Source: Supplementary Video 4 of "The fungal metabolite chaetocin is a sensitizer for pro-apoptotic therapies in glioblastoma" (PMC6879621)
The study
The authors screen a library of compounds against chromatin modifiers in human glioblastoma cell lines, alone or together with TRAIL, a ligand of the death receptors DR4/DR5. They then study one compound, the fungal metabolite chaetocin, described as an unselective histone methyltransferase inhibitor, in combination with several pro-apoptotic agents.

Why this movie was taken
It is one of four matched movies (control, chaetocin alone, TRAIL alone, both together); this one is the combination. U87MG glioblastoma cells in a 6-well plate received chaetocin (100 nM) and TRAIL (100 ng/ml) simultaneously. Transmitted light, single grey panel, no fluorescent marker; inverted microscope, 10x air objective, 37 °C, 5% CO2. Imaging began right after drug addition, stated as one image every 6 min for 16 h; the file has 448 frames, more than that would give, so the real time per frame is uncertain. No clock is printed. Printed scale bar 0.2 mm.

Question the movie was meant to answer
How do the shape, attachment and survival of the cells behave over time under the combined treatment, and if any cells die, when and in what manner?

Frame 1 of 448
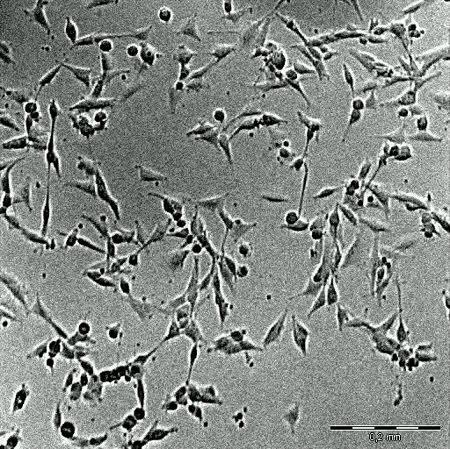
U87MG glioblastoma cells grow as adherent, mesenchymal-like cells: integrin adhesions anchor them to the plastic, actomyosin and microtubules hold out long processes, and neighbours join into cords and clusters. Here most cells are attached and drawn out into spindles or triangles, many touching end to end in a loose network with bare plastic between, so the cytoskeleton and adhesions are working as the drugs arrive.

The experiment probes the threshold for death. TRAIL clusters DR4/DR5, which recruit FADD and caspase-8; in many tumour cells caspase-8 must also cleave Bid and open mitochondria before effector caspases win over inhibitors such as XIAP. Glioblastoma cells often resist TRAIL at one of these steps. Chaetocin, through chromatin or, as reported elsewhere, oxidative stress, might lower that barrier.

A minority of cells are already round and compact, singly or sitting on clusters. With drug only just added, these are probably mitotic, incompletely spread or spontaneously dying cells, and transmitted light cannot separate them in one frame; small dark bodies beside some clusters are probably older debris. This is the baseline. Apoptosis would show as retraction, rounding and persistent blebbing, whereas mitotic cells should divide and respread.

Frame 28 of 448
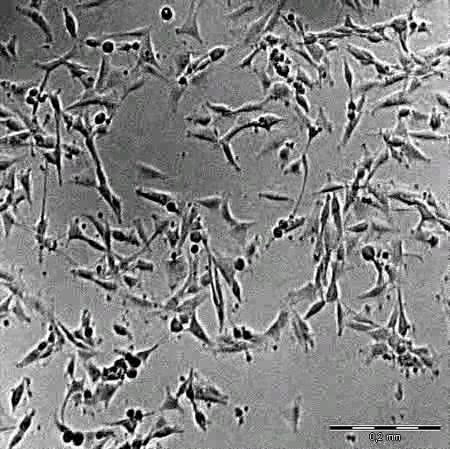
The U87MG population still holds its adhesions and keeps migrating. Most cells remain spindle-shaped, and they remodel the network by extending processes and shifting contacts, so the death threshold has not been crossed in bulk. The long bridge between two clusters in the lower left parts and its ends pull back toward the cell bodies. This is probably ordinary actomyosin-driven retraction as cells crawl apart, since the cells on either side stay attached.

Several round cells from the start prove viable: the large one at the lower left becomes a pair of round daughters, consistent with mitosis, and an isolated one nearby flattens into a spindle. Others stay compact, and new dark rounded bodies appear in the upper cluster, so scattered deaths are possible, though dividing cells could look similar.

A little under one hour has passed, because only every third frame is a new exposure, 6 min apart, and the two between are blends. Receptor and caspase-8 signalling may already be under way, but unlabelled cells cannot show it before effector caspases dismantle the cytoskeleton.

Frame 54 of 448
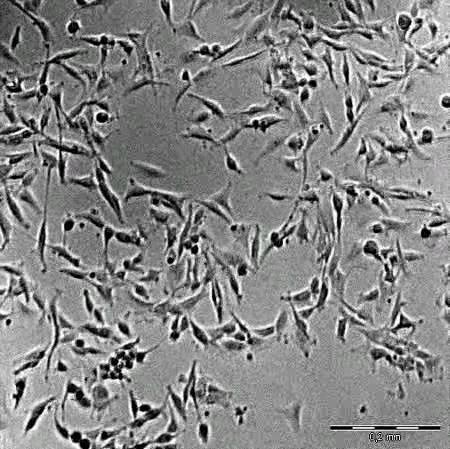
The U87MG population still resists the combined drugs as a whole: most cells keep their adhesions, crawl and rebuild their contacts, and some extend into longer spindles, so actomyosin and integrins still work. Division apparently continues too. Just left of centre in the lower half, a pair of large round cells becomes about four smaller ones, which then begin to elongate, as expected of daughters re-forming adhesions after mitosis.

The compact cluster at the lower left behaves differently. It resolves into a grape-like group of small round bodies that do not respread, while spindle cells beside it stay attached. These are probably cells dying locally and rounding or fragmenting, but loosely attached living cells could look alike.

The round pair at the bottom left, which I read as new daughters, has still not flattened; that weakens my claim that its parent proved viable. Any caspase-driven killing so far is therefore patchy, perhaps reflecting cell-to-cell differences in apoptotic threshold.

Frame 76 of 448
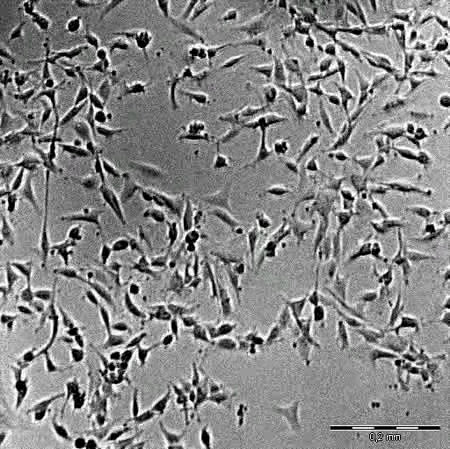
Individual U87MG cells are now crossing the death threshold one at a time, while most of the population stays attached and motile. In the upper left, a star-shaped cell early in this interval pulls in most of its processes and becomes a knobby ball, and it stays that way. A spindle below it holds its length until late, then shortens abruptly into a ragged lump. Near the centre, one cell breaks into a lobed body and another ends crowned with round protrusions.

This lasting, irregular blebbing without respreading fits apoptosis better than mitosis. Known effector-caspase targets could explain it: cleaved ROCK1 drives actomyosin contraction, which pushes out blebs, while cleaved adhesion proteins loosen the grip. Each collapse takes only a few frames, but onsets are scattered, probably because cells differ in how long they take to commit.

The grape-like cluster and the round pair at the bottom still fail to respread, supporting but not proving that they are dying. Without the matched movies, I cannot assign these deaths to the combination.

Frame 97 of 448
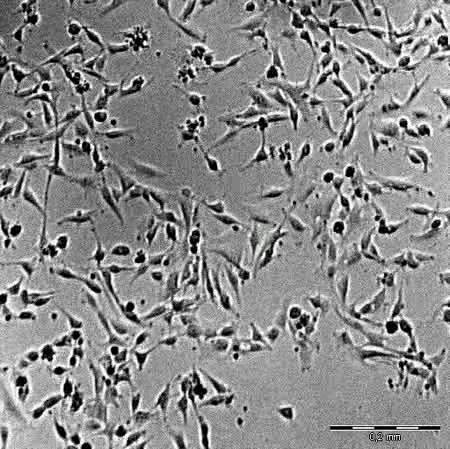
Apoptotic-looking death is spreading through the U87MG population, still cell by cell, and the first committed cells have reached late disassembly. The star-shaped cell at upper left progresses from a knobby ball to a rosette of small round bodies. Its crowned and lobed counterparts nearer the centre also break up, and the curved spindle between them becomes another grape-like cluster. This progression strengthens the apoptotic reading, probably through caspase-driven actomyosin contraction and cytoskeletal breakdown, though caspases are not measured here.

The switch is abrupt: at lower left, a long arched cell holds its shape, then collapses into clumps within one or two exposures, about 6 to 12 min. Near the bottom, an isolated spread cell shrinks to a compact triangle just as quickly, so retraction needs no touching neighbour.

Several smooth, round cells appear on the right and could be mitotic or dying. The ragged lump I noted below the star-shaped cell is elongated again, so I was too quick to count it as dying. Many neighbours remain attached and spindle-shaped.

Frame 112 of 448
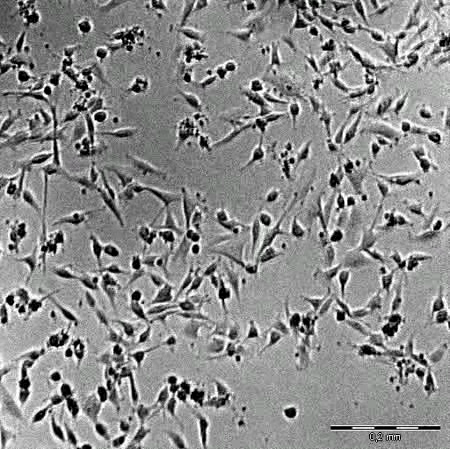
The TRAIL and chaetocin pair is now killing faster across the U87MG population, and touching neighbours sometimes go within a few frames of each other. The area occupied by attached, textured cells, which peaked about an hour earlier, has clearly begun to fall. Near the bottom, several spindles sharing a cluster retract into a row of dark round bodies, and at the left edge a group of elongated cells does the same earlier in the interval. This could reflect sister cells with similar caspase thresholds, shared tension or chance; the movie cannot separate these.

Some cells round first and bleb later: two compact cells at the middle left break into lobed clusters, and one of the smooth round cells at lower right becomes lobed instead of dividing visibly. The once-ragged cell below the star-shaped one, which had re-elongated, collapses into a knobby ball only at the end, so its earlier shortening was reversible or a failed start.

The isolated triangle is now a smooth sphere without obvious blebs; mitotic rounding is possible, so I should not have used it as evidence of contact-independent death. Many spindles remain attached, showing that commitment is still uneven.

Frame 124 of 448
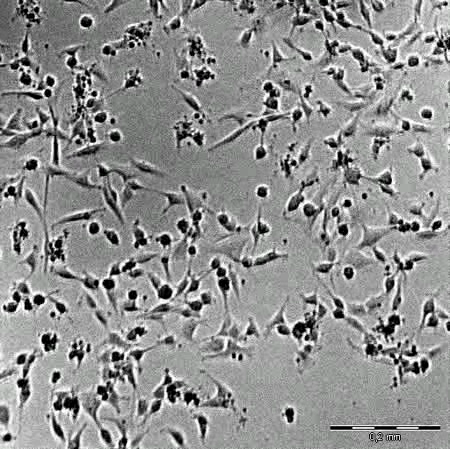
The U87MG population keeps losing cells through the same two-stage sequence: a cell first lets go and rounds, then blebs apart. The small smooth sphere at lower left stays round for the first half of the interval, then becomes lobed and shrunken without giving two daughters. Three neighbours in the upper middle, spindle or round before, turn into grape-like clusters. The lag between rounding and breakup suggests that adhesion loss comes before full contractile blebbing, though rounded cells also include candidates for mitosis.

Retraction itself is fast. A spindle at left of centre draws its body into one end and becomes a ball within one or two exposures, about 6 to 12 min, and near the centre several long processes disappear late in the interval. A nearby triangular cell rounds early into a large dark sphere but stays smooth, so its fate is open, as is that of the isolated bottom sphere, now elongated and uneven.

Many long spindles still hold on, so slower commitment or resistance persists.

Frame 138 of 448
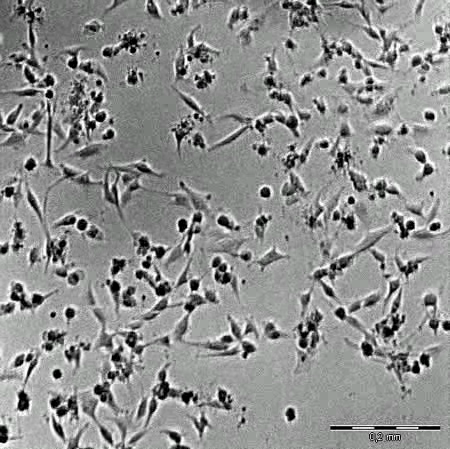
Apoptotic-looking death continues through the U87MG population, and some cells left open earlier now go the same way. The large dark sphere left of centre stays smooth for most of the interval, then becomes smaller and lobed without visibly dividing, which favours death over mitosis. At lower left, two spindles round up within a few frames, and neighbours in the upper middle shorten into a chain of round bodies, as expected if contractility outlasts adhesion.

The loss is now a population effect. Long, dark cell outlines have fallen to about two-fifths of their early peak, from nearly seventy to about twenty-six in the field, so most cells can no longer hold a spread shape. Round cells still keep a dense, sharply bounded look, as expected if they have contracted with their membranes largely intact, although transmitted light cannot test permeability.

Surviving cells remain active: on the right, attached cells stretch into a long cord, so commitment is still uneven. The isolated bottom cell is compact again, still undivided and unresolved.

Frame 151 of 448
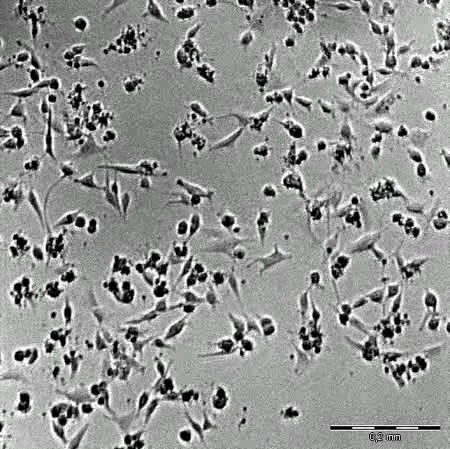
Apoptotic-looking death continues to recruit attached U87MG cells. A spindle in the upper middle stays long for about half the interval, then shortens into a lobed body within a few frames. On the right, the long cord I cited as surviving activity breaks up in the second half, leaving a shortened spread cell and round bodies, so active stretching did not mean lasting resistance. The isolated bottom cell finally becomes ragged and lobed without dividing, which favours death and shows that breakup needs no neighbours.

Dead-looking bodies accumulate where the cells collapsed. Left of centre, neighbouring cells that rounded separately now lie together as a loose ring of dark, lobed bodies. Remaining contacts probably hold them, because most stay near their former positions instead of floating away.

Rounding is not always terminal. One round cell at lower left elongates into a short spindle, perhaps re-adhering. The star-shaped cell near the centre and several spindles remain spread, so commitment is still uneven.

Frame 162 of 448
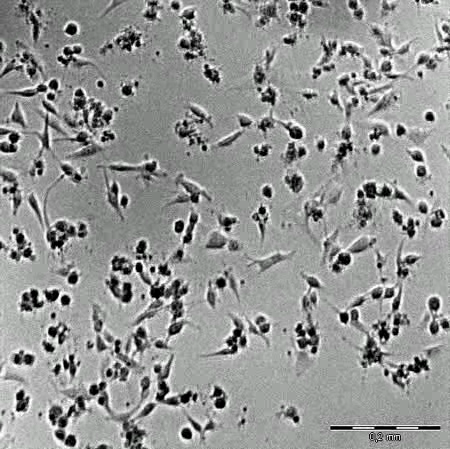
Apoptotic-looking retraction continues to take spread U87MG cells in ones and small groups. At lower left, a spindle beside two round cells rounds early. The short spindle below it, which had re-extended from a ball in the previous interval, keeps its length for half of this one and then draws into a compact ball again, so its recovery lasted only about an hour or less. Spindles in the central cluster shorten into a chain of dark lobes. Late on, the broad, thin cell near the centre pulls into a smaller, denser polygon, so its fate is still open. Caspase-driven contraction and adhesion loss probably underlie the completed collapses.

Contraction alone is not commitment: a flat, pale cell at lower left condenses into two joined bodies, then stretches out again, perhaps by re-adhering or dividing. A cell can therefore shorten and spread at least once before it collapses, as expected if early contraction is reversible until effector caspases have cut enough of the cytoskeleton. The star-shaped cell near the centre also stays spread.

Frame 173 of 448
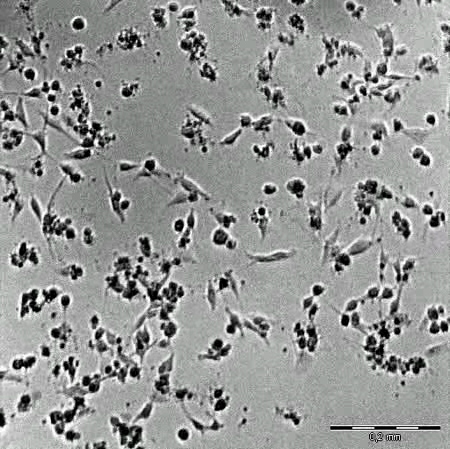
Apoptotic-looking retraction keeps taking spread U87MG cells, and the cell bridges that still join them are giving way. At lower left, the long arched process linking two clusters disappears by mid-interval, leaving compact bodies at its ends, and a pale spindle nearby condenses early into two dark lobes that do not respread. A long-tailed cell near the centre holds its tail until past mid-interval, then shortens into a knobby clump. Probably actomyosin still contracts while adhesions lose their hold.

The polygonal cell I left open near the centre darkens and rounds into a slightly uneven ball by mid-interval. Its stepwise shrinkage leans toward death, but mitosis is not excluded. At the far right, a large smooth round cell is replaced by a cluster of several small bodies, more than two daughters would account for, so it probably blebbed apart.

The star-shaped cell near the centre narrows into a slender, slightly curved spindle but stays attached. Slow commitment or resistance therefore persists in some cells.

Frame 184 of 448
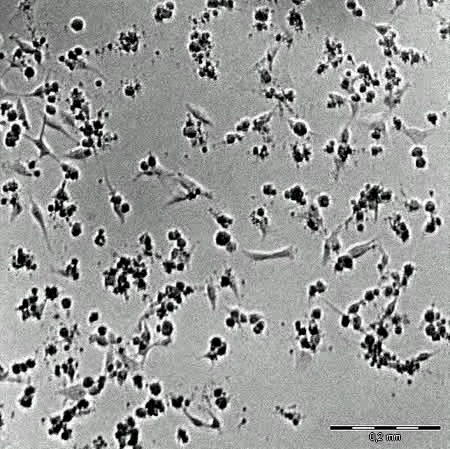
Apoptotic-looking retraction is now dismantling groups of U87MG cells. In the upper right, a tall spread cell and the spindles below it hold shape early on, then shorten into grape-like clusters. At lower left, strands linking two parts of the central cluster give way by mid-interval, leaving a compact ring of dark bodies apart from the elongated cells below. Contracting cells probably pull on weakening contacts, which could explain why bridges fail as neighbours collapse.

Onsets remain independent: a spindle below the cluster retracts between successive exposures, so within about 6 min, while a round cell and its spindle neighbour above become a lobed clump only at the end. An isolated sphere near the bottom stays smooth, then breaks into small lobes without visible division, favouring delayed blebbing over mitosis.

The former polygonal cell near the centre remains one undivided ball, still unresolved. The slender, formerly star-shaped cell beside it and several left-side spindles stay attached, so commitment is still incomplete.

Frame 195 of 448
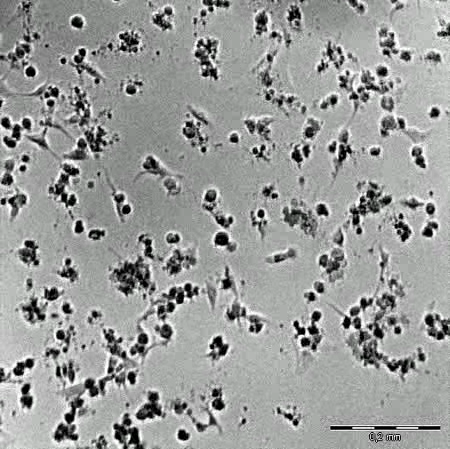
Apoptotic-looking retraction is now reaching U87MG cells that had outlasted most of their neighbours. The slender, formerly star-shaped cell near the centre, which I offered as a sign of slow commitment or resistance, holds its length early on, then shortens steadily to about half, so slow commitment now fits better. Its gradual contraction, over about 20 min, contrasts with faster collapses: to its right, a broad spindle beside a dark cluster becomes a rounded body by mid-interval, and the adjacent attached cell shortens soon after.

Up and to the left of the slender cell, two spread cells crossing each other stay extended past mid-interval, then give way to separate round bodies from one exposure to the next. Such near-synchronous loss could reflect shared tension, similar caspase thresholds or chance.

The large ball near the centre is still smooth and undivided; a long mitotic arrest or delayed blebbing both remain possible. Several left-side spindles are lost too, but a few processes persist there, so killing is advanced but incomplete.

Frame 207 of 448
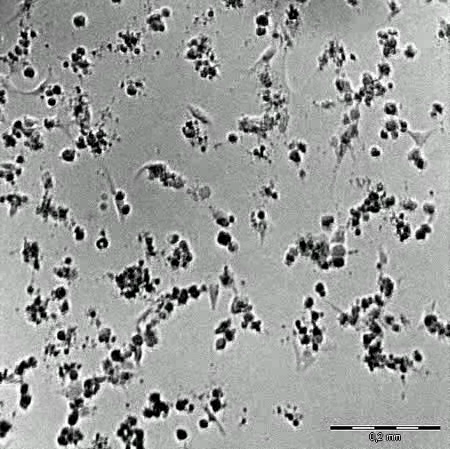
U87MG killing is moving from shape collapse toward loss of anchorage, as whole dead-looking clusters work loose. The large grape-like cluster left of centre jumps roughly 30 to 40 µm toward its upper left between two exposures and returns by the next, without changing much inside. That is far too fast for crawling, so it is probably rocking on a few remaining tethers.

The remaining attached cells continue to collapse. The slender, formerly star-shaped cell rounds up early, completing its slow contraction before it becomes hard to separate from a neighbouring cluster. The branched spindles at the left edge hold until near mid-interval, then become lobed clumps. Above the large cluster, a tailed cell loses its bridge to a round neighbour and beads into a lobed chain, although its curved tail persists, so contraction need not release every adhesion.

The smooth central ball remains undivided and unresolved. A triangular cell at right and a few spindles stay spread, so killing is still incomplete.

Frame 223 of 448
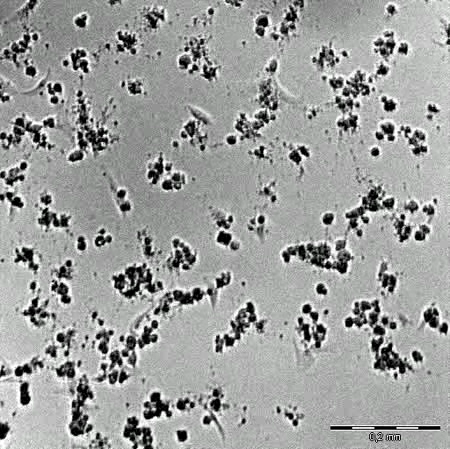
The last attached U87MG cells are giving way, so anchored, spread cells are now few. The triangular cell at right, which I cited as a survivor, collapses near mid-interval into a grape-like group. The tall spread cell in the upper right loses its long lower process gradually and draws up into a cluster. Near the centre, a tapered cell holds a thin bridge to its neighbour early on, then the bridge fails and both ends become lobed, as expected if contraction outlasts adhesion.

The curved tail left of centre shortens and is lost as its lobed chain balls up, so its persistence was only a delay in release.

A few thin spindles and pale triangular sheets remain. Most hardly move, unlike the crawling cells seen earlier, but a thin curved process in the upper middle bends and shifts beside its cluster. They could be resistant cells that have stopped migrating, or flattened remnants still stuck to the plastic; outline alone cannot show viability. The dark central ball becomes more angular yet stays undivided, so its fate remains open.

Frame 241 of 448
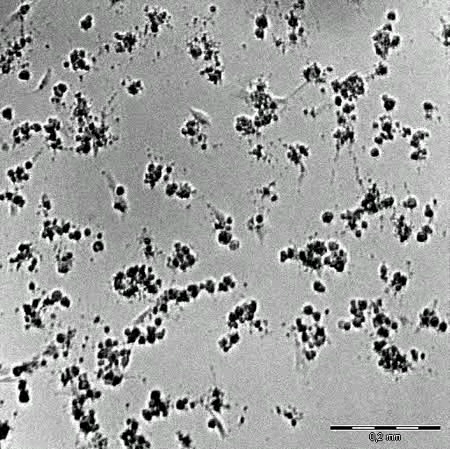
Most of the U87MG population is now dead-looking, and the remaining activity is late contraction and dispersal. The small triangular cell in the chain left of centre draws in its tapered foot by the first third of the interval and becomes another round bead. Cohesion also fails: one lobed aggregate below the centre splits in two in the second half, and a gap opens along the lower-left chain, probably as adhesions between bodies are lost.

A few cells still change shape. At upper left the pale crescent becomes a shorter spindle. In the upper middle, a pale tail swings and stretches from a dead-looking cluster toward another, ending as a thin strand. This could be a surviving cell's protrusion or passive pulling between drifting clusters.

At left, a lobed body shifts and rearranges beside its neighbours but keeps dense material throughout, so nothing there suggests lost membrane integrity. A small round body nearby ends with a pale centre, like a ring; it has had that look on and off since earlier, which fits a vacuole, a bleb or a change of height better than lysis.

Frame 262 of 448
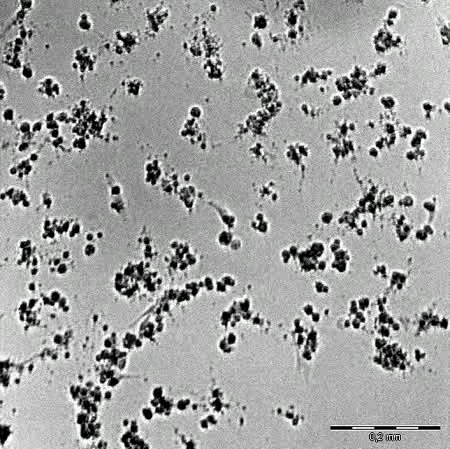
The longest-lasting U87MG cells are now contracting, so some pale, spread shapes that I thought might be inert remnants were still mechanically active. In the upper middle, the pale triangular cell keeps its spread form early on, then condenses into a dark sphere by mid-interval or soon after. The upper-left spindle is lost into a cluster at about the same time, and a spindle near the bottom shortens into round lobes. A small tapered body near the centre also becomes compact. This probably reflects late caspase commitment in slow cells, with adhesions failing under contraction.

The ring-like body at left becomes dense again by the end. A body that has lost its membrane should not regain density, so a vacuole, a bleb or a change of height remains the better reading.

Anchorage keeps failing: the upper-middle strand disappears as its cluster reshapes into a curved chain, and bodies at the lower left shift abruptly at the end, probably by drift. A tapered cell near the centre and a spindle along the lower-left chain remain stretched, though their viability is uncertain.

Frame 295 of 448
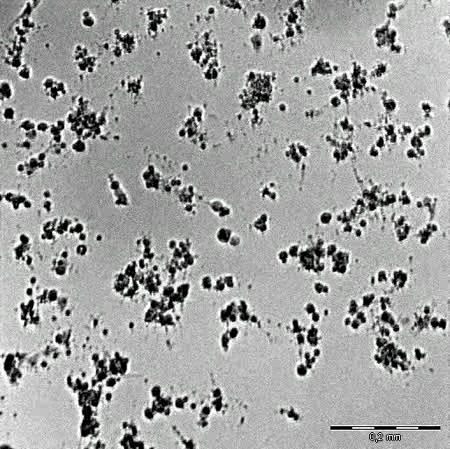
The last clearly stretched U87MG cells are now giving way, and the tension they carried is released into the clusters around them. The spindle bracing the lower-left chain stays taut at first, thins to a strand by about a third of the interval, then fails. Its two halves draw apart into compact aggregates, one against the large cluster above, as expected if contracting cells pull on weakening contacts. The tapered cell near the centre shortens into round bodies over the same period, and a pale triangular foot below and right of centre condenses into a row of spheres by mid-interval. I had left the first two cells' viability uncertain; their active-looking collapse suggests they were alive until late.

Cluster compaction continues: the curved upper-middle chain folds into a dense mass, through residual contraction or passive recoil.

The round body at left that had become dense turns ring-like again from mid-interval onward. Coming and going like this fits a vacuole, a bleb or a change of height better than membrane failure. Little spread cytoplasm remains beyond thin strands and a pale elongated shape at the upper-left corner.

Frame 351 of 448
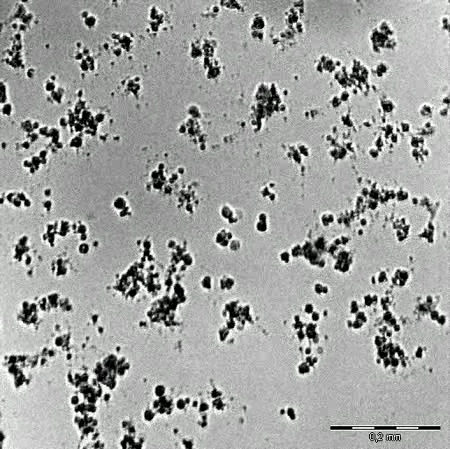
The U87MG population has almost finished changing shape: I see no clear respreading or division, and most bodies stay near their places, so bulk killing appears complete. At the upper-left corner, the pale elongated shape is lost among round bodies. Left of centre, a narrow body shortens early into a compact ball with small lobes. Near the centre, the smooth sphere beside a paler one finally becomes lobed at the end. It is the ball I had left unresolved: it has stayed in place as one round, undivided body for about six hours since it rounded. That is far longer than an ordinary mitosis, so early rounding with delayed blebbing fits best, although death after a long mitotic arrest is not excluded.

Aggregates are still rearranging. The upper-right cluster gathers into a denser mass, while the lower lobe of the large aggregate left of centre shifts abruptly and reshapes. Failing tethers, fluid motion or residual contraction could each explain this, so movement no longer indicates life. The ring-like body at left keeps its pale centre for most of the interval but darkens inside toward the end while its neighbours look unchanged, so a vacuole or local change of height is likelier than a general focus shift.

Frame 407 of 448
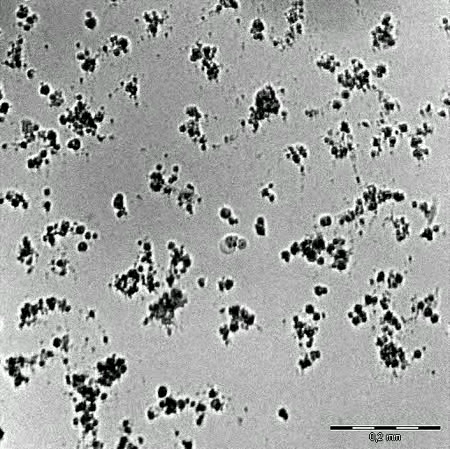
Bulk killing of the U87MG cells appears finished, and at least one corpse now seems to be passing from apoptotic-looking breakup into secondary necrosis. Near the centre, the long-undivided ball that recently became lobed loses its dense look early in the interval, its dark area falling by about a third within roughly half an hour. A thin, translucent blister then swells around it within about 20 frames, or 40 min, and stays to the end, while nearby bodies remain dark. With no phagocytes to clear it, a corpse probably exhausts its ATP and ion pumping, so water enters and lifts the membrane off the cortex. A large fluid-filled bleb with intact membrane remains possible without a permeability dye.

Just below and to the left, a compact body loses about half its area by mid-interval, over about 30 to 40 min, and then stays at that size, probably by fragmenting or shedding lobes. The ring-like body at left becomes dense throughout, which argues against lost membrane integrity there. Elsewhere, lobes of aggregates shift and rotate on loose tethers, but I see no clear respreading or division, so recovery is not evident.

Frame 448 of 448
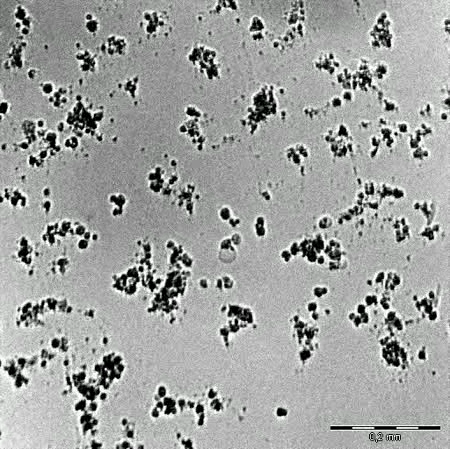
The U87MG corpses are now mostly in late disintegration, and paling like that of the blistered body is appearing in a few others. Near the centre, the blister slides from around that body to its lower side by mid-interval and then persists as a translucent sphere, with the condensed remains at its rim. That off-centre form fits a large membrane blister better than whole-cell swelling, so my secondary necrosis reading remains only probable. To its right, a dense round body above the large aggregate turns pale and ring-like by mid-interval and stays so, while one of a pair below the blister pales late. Two small clusters also lose bodies to fading, by lysis or detachment.

The large aggregate left of centre folds its lower lobe upward, probably on loose tethers.

I see no respreading or division. Overall, initially attached, motile cells died asynchronously by retraction, rounding and lobed breakup, an apoptotic-looking course. In the matched fields, untreated cells form a denser network by the end, TRAIL alone leaves scattered lobed corpses among many spread cells, and chaetocin alone leaves many spread cells with more round ones late. The near-total loss therefore depends on both drugs in these fields, but one field each cannot test formal synergy, and no inhibitor tests caspase dependence.

